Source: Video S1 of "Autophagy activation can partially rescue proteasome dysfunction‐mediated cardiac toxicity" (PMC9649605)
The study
The authors use Drosophila to test what happens when the proteasome, a main protein-degradation machine, is impaired in the heart by RNAi against the subunit gene Prosβ5 or, in the whole fly, by proteasome-inhibitor drugs. They also test whether genetic, dietary or drug activation of autophagy changes the outcome.

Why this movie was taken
It is the control recording (+/Gal4TinCΔ4: the heart-specific driver alone, with no RNAi or other transgene driven), for comparison with movies of other genotypes. A young adult fly was dissected to expose the heart and kept in oxygenated artificial hemolymph at room temperature, then filmed with a digital camera on a microscope. Single view; no fluorescent marker is described, so the yellow-orange colours do not report a molecule. No labels, clock or scale bar are seen in the first and last frames; the frame interval and scale are not stated. The file has 252 frames. Beat counts in the study were normalised to 30 s; rhythm was scored as beats per 5 s.

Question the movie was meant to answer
In a control fly, does the exposed heart move, how often, and how regular is the rhythm?

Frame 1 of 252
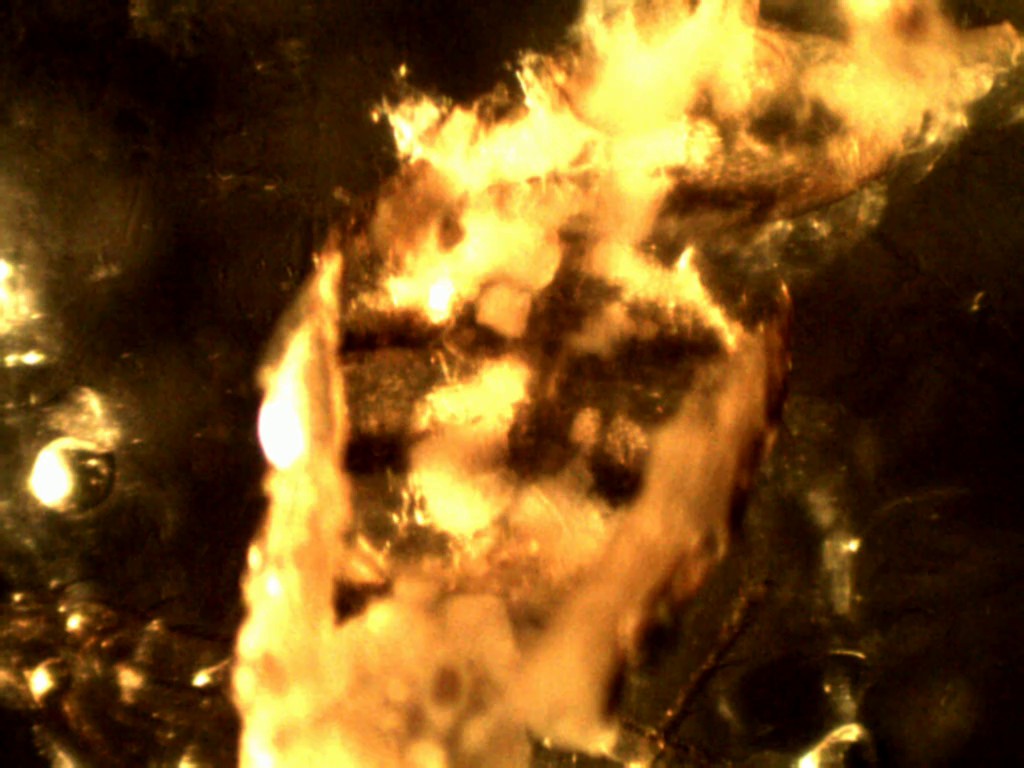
The heart of this young fly lies exposed along the dorsal midline of its opened abdomen, still attached to the body wall and bathed in oxygenated artificial hemolymph. In adult Drosophila the heart is a thin muscular tube, one cardiomyocyte thick on each side, underlain by longitudinal muscle fibres and tethered by alary muscles (PMC10822924). It draws hemolymph in through valved ostia and pumps it along the body. Its beat is myogenic: ion channels and calcium cycling in the cardiomyocytes trigger actomyosin contraction, and neural and hormonal inputs mainly adjust rate, rhythm and beat direction, so it can keep beating after dissection. Sustained beating also depends on replacing worn sarcomere and mitochondrial proteins, which is why the study impairs the proteasome. Here the heart driver activates no transgene, so the cardiomyocytes should retain normal proteasome function and provide the baseline rate and rhythm.

The cut body wall forms a flank on each side, and the dark transverse bands between them are probably pigmented tergite cuticle seen from inside. Opaque tissue, probably fat body, hides much of the heart: in order along the midline, a block-shaped lobule, a middle lobe and an end lobe. Which of these lies nearer the head is not evident. I cannot trace the heart walls, so contraction may show mainly as tugging on this tissue. A single frame cannot tell whether the heart is contracting, relaxed or paused.

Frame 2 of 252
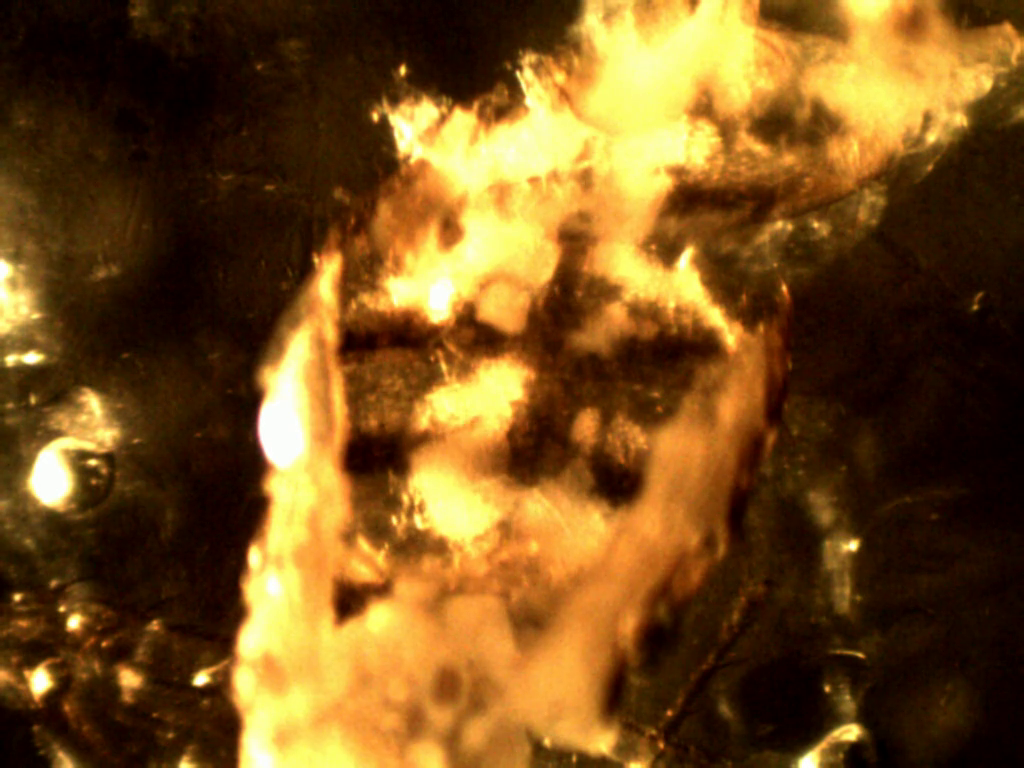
The heart probably relaxes between these two frames, letting the tissue attached to it slide apart along the midline. The end lobe slips lengthwise away from the block-shaped lobule by about 3% of its own length, and the block-shaped lobule moves the opposite way by a similar distance. The middle lobe between them draws back very slightly from the midline, and a faint lengthwise streak in the dark midline strip fades. The cut flanks stay almost still, so the whole preparation is not drifting.

In the adult fly heart generally, actomyosin shortening narrows the tube, and longitudinal fibres run along its ventral surface (PMC10822924); elastic tissue and alary muscles then reopen it. Tissue tethered at separate points would draw together during contraction and part during relaxation, so the mainly lengthwise motion fits such a tube. The streak may be part of the heart wall or a fibre that tilts with it. Without a visible lumen, naming this step relaxation is a guess, and a twitch of body-wall or residual gut muscle remains possible. One displacement is not a rhythm; repeated returns would support a heartbeat.

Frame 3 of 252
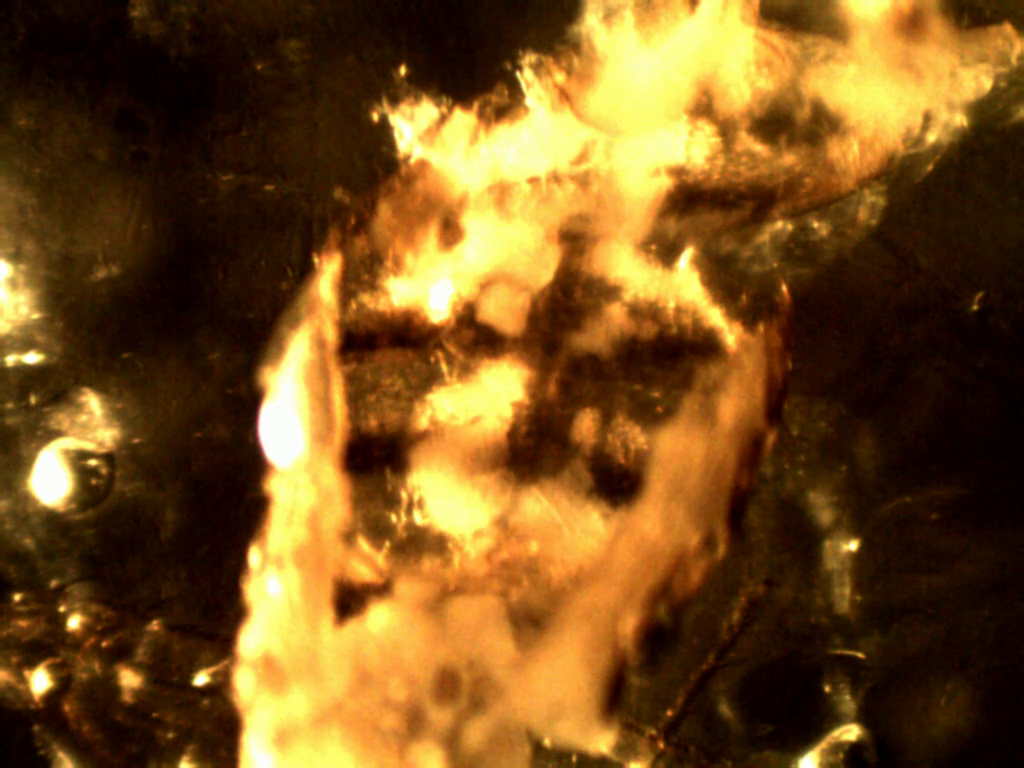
The heart has probably begun to contract again, drawing its attachments back together along the midline. The end lobe returns most of the way toward the block-shaped lobule, the block-shaped lobule recovers about half of its own shift in the opposite direction, and the lengthwise streak becomes distinct again. The middle lobe has hardly moved, and the cut flanks stay in place, so the motion remains local to the midline.

This out-and-back movement fits a contraction–relaxation cycle better than settling tissue, which would not be expected to return. In fly cardiomyocytes generally, calcium release drives actomyosin shortening, then calcium is pumped back into the sarcoplasmic reticulum while elastic tissue and alary muscles reopen the tube. The end lobe has recovered more of its travel than the block-shaped lobule, so either the two ends of this stretch do not shorten in step or their tethers differ in stiffness. The streak may be part of the heart wall or a fibre tethered to it, but I still cannot trace a lumen. The shifts are small, and a residual muscle twitch could also reverse. One return gives neither rate nor regularity.

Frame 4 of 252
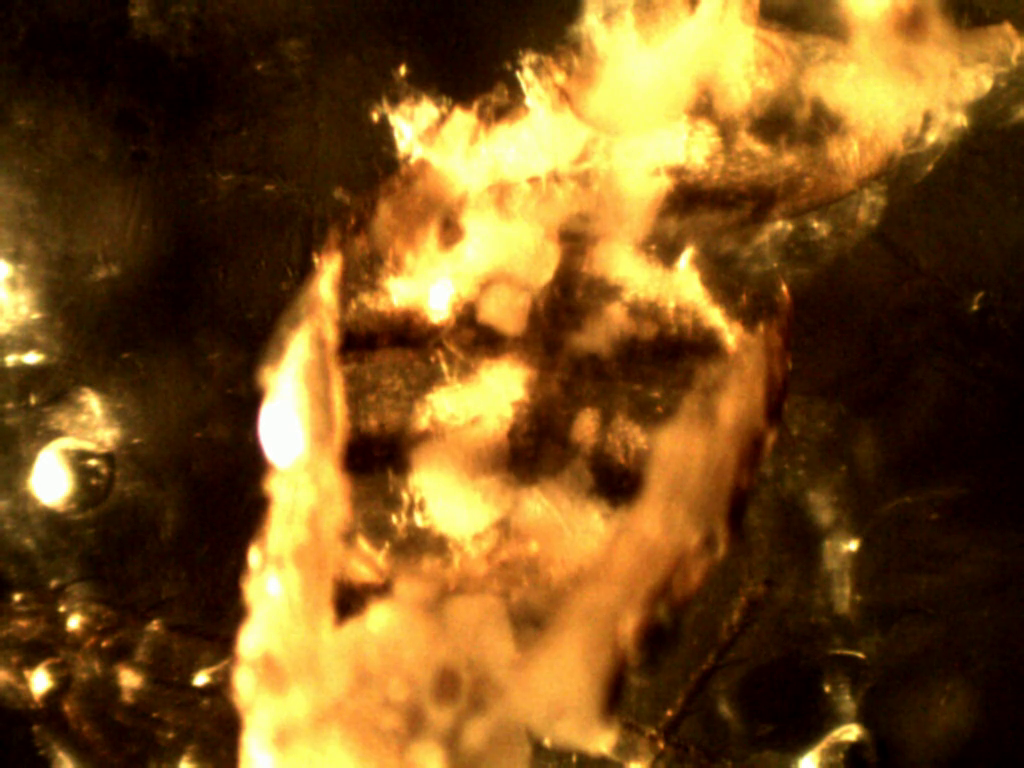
The heart is probably partway through relaxing from the same contraction, not yet back in the position of frame 2. The lengthwise streak has dimmed but not vanished, and the end lobe has slid back only part of the way. The block-shaped lobule still holds about the displacement it had in frame 3, and the middle lobe now leans slightly closer to the midline. The cut flanks and the small clumps on the far side of the midline hold nearly still.

The end lobe is thus already returning while the block-shaped lobule and middle lobe remain displaced. Activation could reach successive parts of a contracting tube at different times, or soft tissue could follow the wall with a delay; four frames cannot separate these. A myogenic heart would produce such cycles as its cardiomyocytes repeatedly depolarise, release calcium and shorten, then relax, although rhythmic contraction of leftover gut or body-wall muscle is not excluded.

Because the position changes greatly at every frame, sampling may be too coarse to show the speed of contraction or relaxation, and these few frames still cannot establish rate or regularity.

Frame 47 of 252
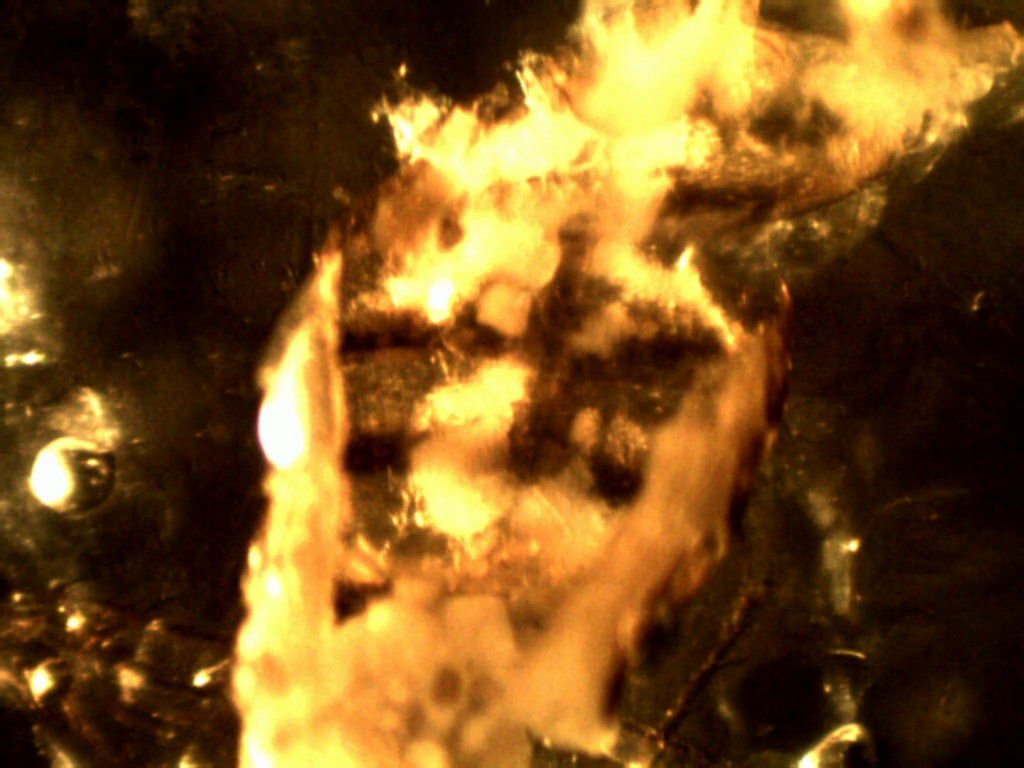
The heart has twice paused and restarted since frame 4, and by frame 47 it is beating again. The attached tissue is first drawn together once every two to three frames, until frame 23. It then rests through about seven frames, makes two beats, rests again through frames 36 to 43, and resumes at frame 44. During both pauses the lobes sit in the separated position with the streak faint, so this is probably the relaxed state and the drawn-together position with the streak distinct probably marks contraction.

The pauses are not silent everywhere. A small site on the midline beyond the block-shaped lobule still jerks, most clearly at frames 28 and 40, while the end lobe stays almost at rest. At frame 28 the pull reaches the streak faintly and dies out before the end lobe. An excitation that starts at one end of the heart and fails to spread along it would look like this; a separate gut or body-wall muscle is the main alternative.

In intact flies, pauses occur occasionally at full relaxation (PMC5362267). The two restarts show that the pacemaker, or its conduction, recovered without any lasting contracture of the tissue.

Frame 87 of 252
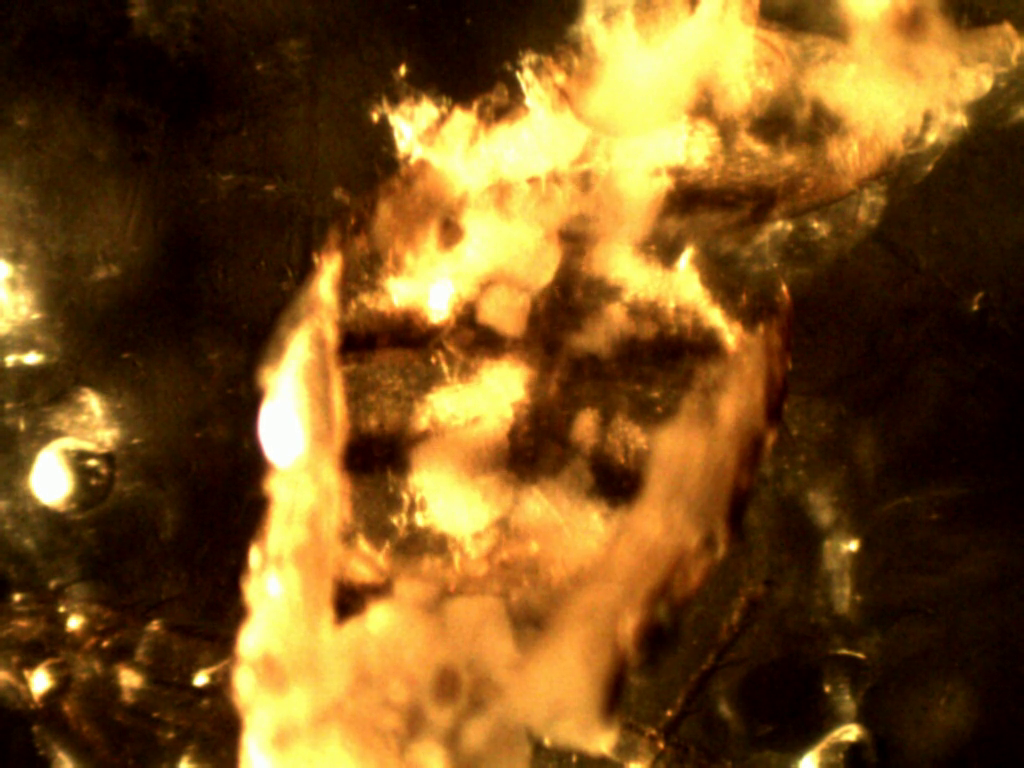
The heart beats steadily through this stretch, without another long pause. After one slightly longer gap, the tissue is drawn together about every three frames from frame 51 to frame 87, where the streak is distinct again. That spacing is a little longer than the roughly 2.7 frames of the opening beats, so the pacemaker has probably restarted at a slower tempo. The lobes and cut flanks keep their resting arrangement, so repeated pulling has neither loosened the attachments nor left the tissue in a lasting contracture that I can see.

In fly hearts generally, tempo depends on how quickly ion channels bring the cardiomyocytes back to threshold, and nerves and peptides adjust it; which of these acts here is not visible.

The excursions look smaller around frames 78 to 84, then large again. With a beat close to three frames long, successive frames catch nearly the same phase of each beat, so this probably reflects sampling and not weaker contractions. The hidden lumen prevents a judgement of beat strength or relaxation speed. The record also says nothing directly about proteasome activity, which this control only presumes to be normal.

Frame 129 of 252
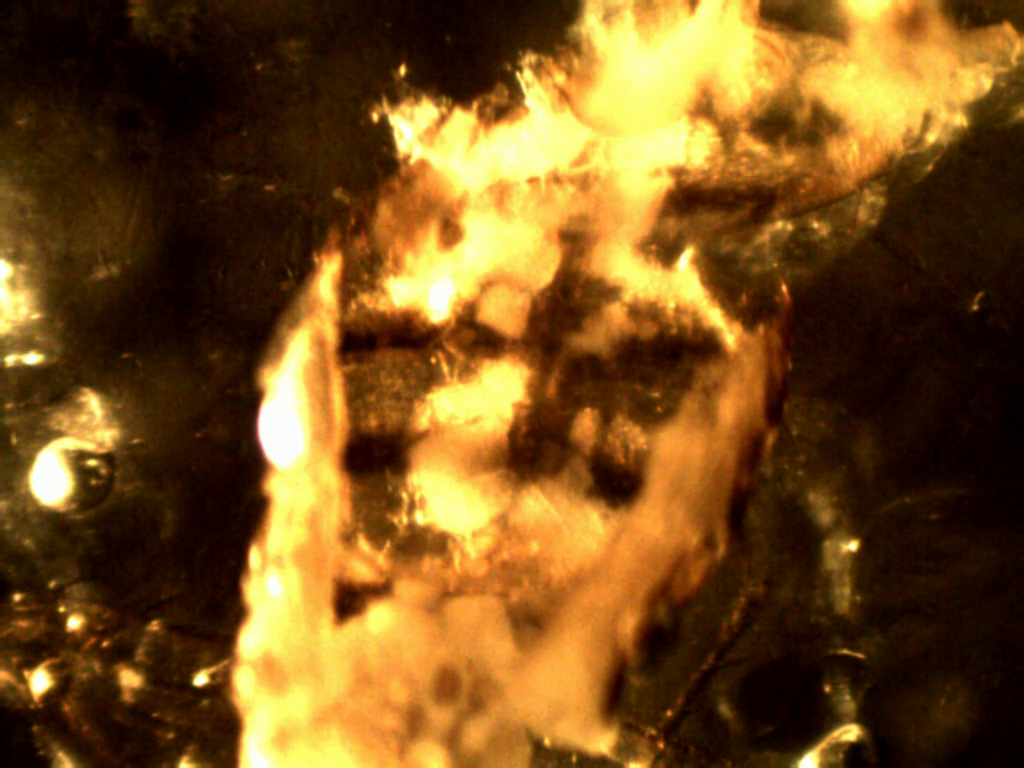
The heart pauses once more and then picks up a faster tempo, reaching frame 129 in a drawn-together phase with the streak distinct. Beats come every three frames up to frame 96, the next is late, at about frame 100, and the tissue then stays almost at rest through frames 102 to 105. From frame 106 it is drawn together about every 2.6 frames without another gap. During the pause the small midline site beyond the block-shaped lobule moves weakly by itself at frame 103, and only a trace of motion follows in the lobules.

A change of tempo across a pause could mean that a different pacemaker site took over. Adult fly hearts are known to alternate between forward and backward beats under separate innervation (PMC12965717). The spread of contraction along the tube is too fast for this frame spacing to show a reversal here, so that remains a guess. A passing conduction failure, followed by recovery of the original pacemaker, would also fit.

The tissue returns to nearly the same resting arrangement afterwards, with no lasting contracture or loosening. Rhythmic residual muscle also remains possible.

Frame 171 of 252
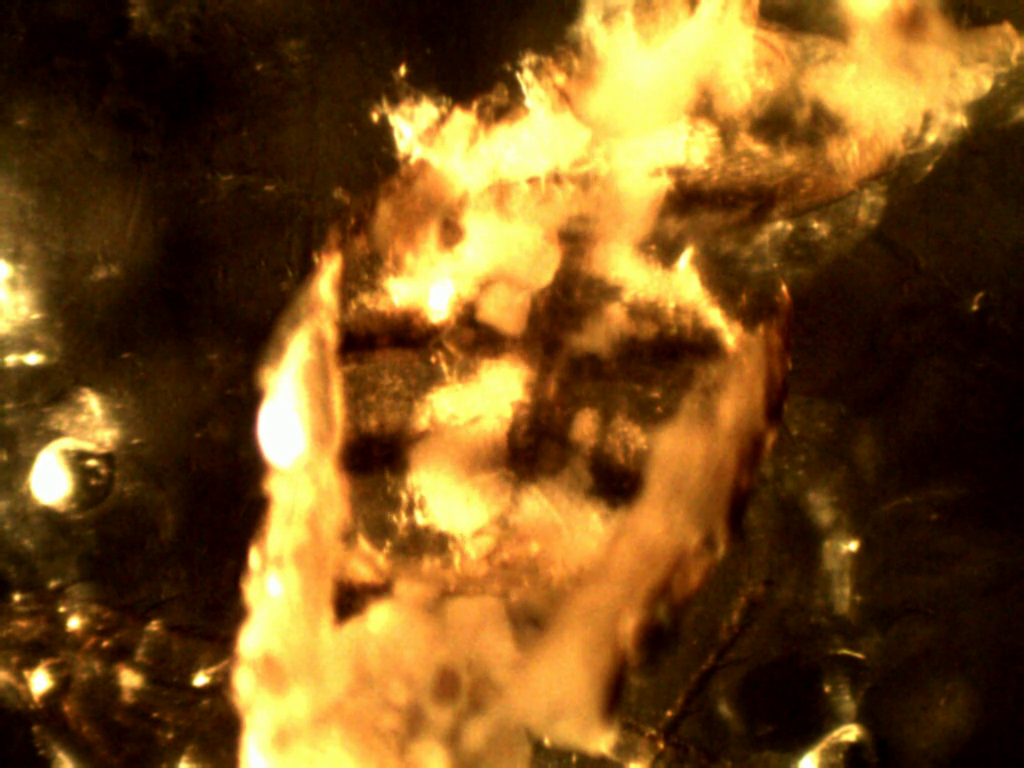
The heart holds the faster tempo without a pause from frame 130 to frame 171. The tissue is drawn together every two to three frames, on average about 2.6, and the streak is distinct again at frame 171. A steady pacemaker whose period falls between two and three frames would give just this mixture, so the uneven counts need not mean an uneven beat. Such steadiness requires each calcium transient to be cleared and each cardiomyocyte brought back to threshold on a nearly constant schedule.

The resting tissue does shift slightly. After about frame 165 the end lobe no longer slides back quite as far between beats, stopping short by roughly a third of its usual travel, and the block-shaped lobule also settles a little in that same direction. One flank's outer edge begins to brighten at about this time. Because both midline pieces move the same way, instead of toward each other, this looks more like tissue or fluid resettling than a rise in resting heart tension. The lobules and streak still move with each beat, so the coupling to the beating structure is kept.

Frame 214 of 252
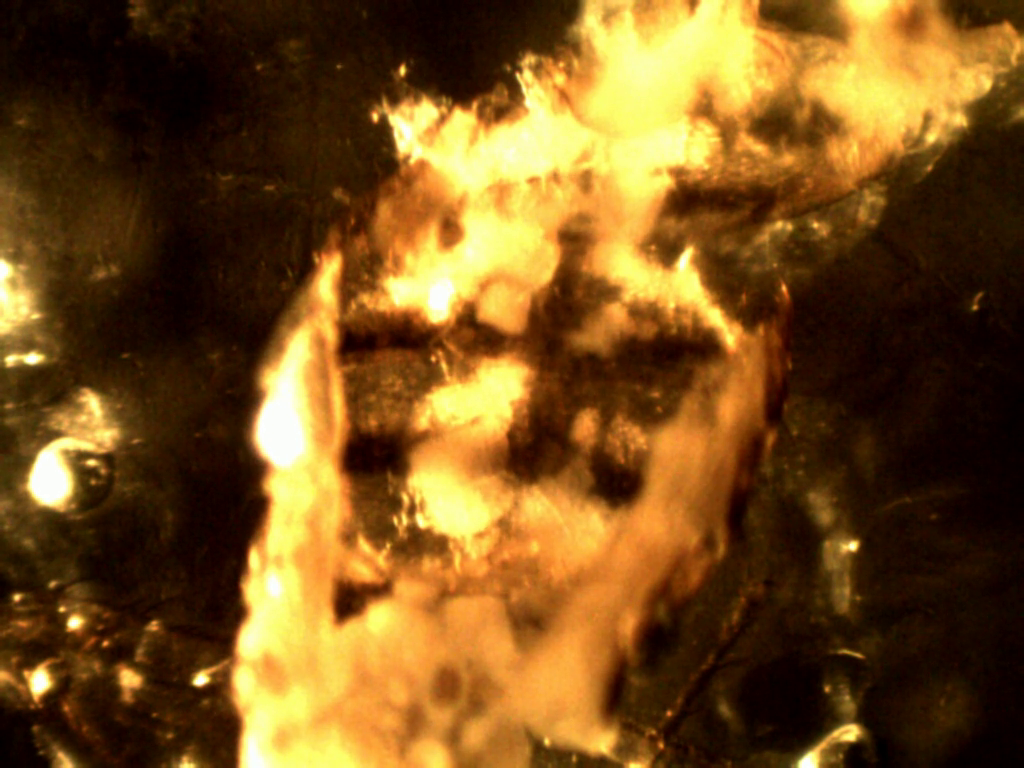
The heart keeps its tempo with no pause up to frame 214, the tissue being drawn together every two to three frames, about 2.7 on average. The streak is distinct at frame 211 and faint in frames 212 to 214, but at frame 214 the lobules have again begun to move slightly, when the next beat is due. The frame has therefore probably caught the edge of a contraction, so the missing streak indicates neither arrest nor lost tissue.

The end lobe stays in its slightly shifted resting place and now travels about a third less with each beat, whereas the block-shaped lobule and the streak move as far as before. A general loss of contractile force would be expected to shrink all three, so the smaller travel more likely reflects a changed tether or contact of that lobe. One flank's outer edge brightens further until about frame 205 while its outline bulges slightly outward.

In fly hearts generally, a long-lasting beat requires each calcium transient to be cleared before the next excitation. The regular recurrence fits that continued cycling, though calcium is not measured and residual muscle remains a possible source.

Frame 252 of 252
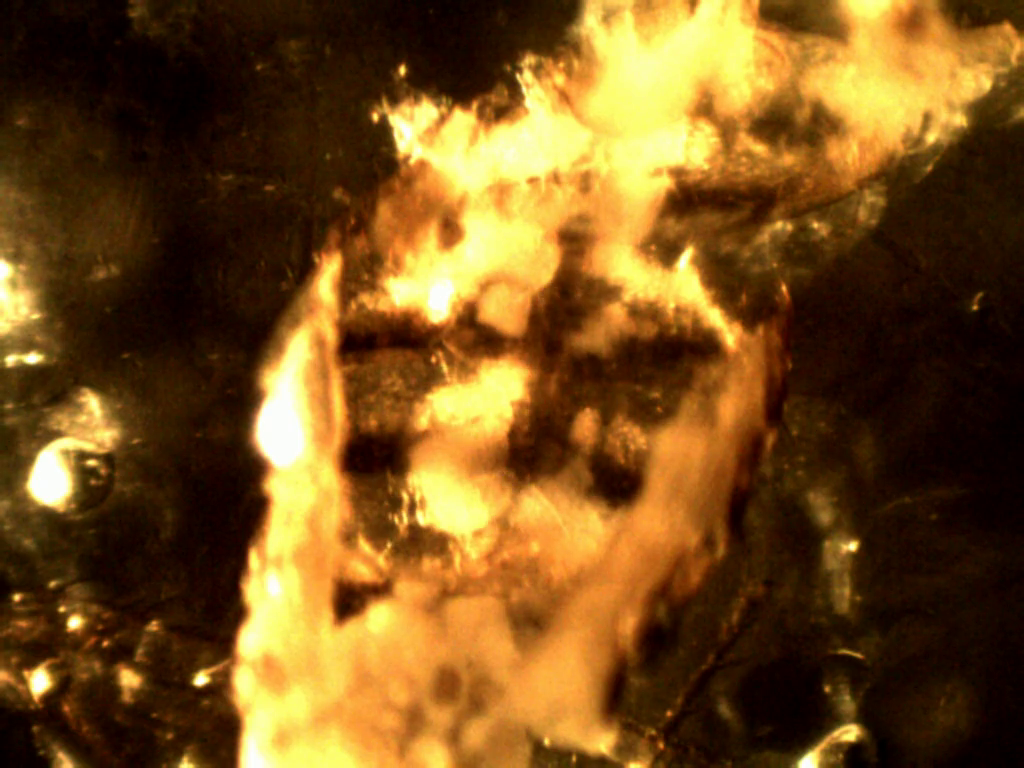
The heart is still beating regularly as the recording ends. From frame 214 to frame 252 the tissue is drawn together every two to three frames, about 2.5 to 2.6 on average, with no pause. In the last frames the streak is distinct at frame 247, faint at 248, visible at 249 and 250, faint at 251 and back at 252.

The uninterrupted run now reaches back to frame 106, some 56 beat intervals at about 2.6 frames each, so the pauses and slower tempo of the first hundred frames did not return. A preparation that was failing would be expected to slow, weaken or pause more with time; this one became steadier. Recovery from dissection, or stable activity of a single pacemaker site, could explain that, and the movie does not separate them.

The midline lobes and flanks keep the arrangement reached after the small shift near frame 165, with no visible contracture. In fly hearts generally, such persistence requires cardiomyocytes to keep restoring ion gradients and clearing calcium between beats. The unseen lumen, possible residual muscle and unknown frame interval still prevent a rate in beats per second.

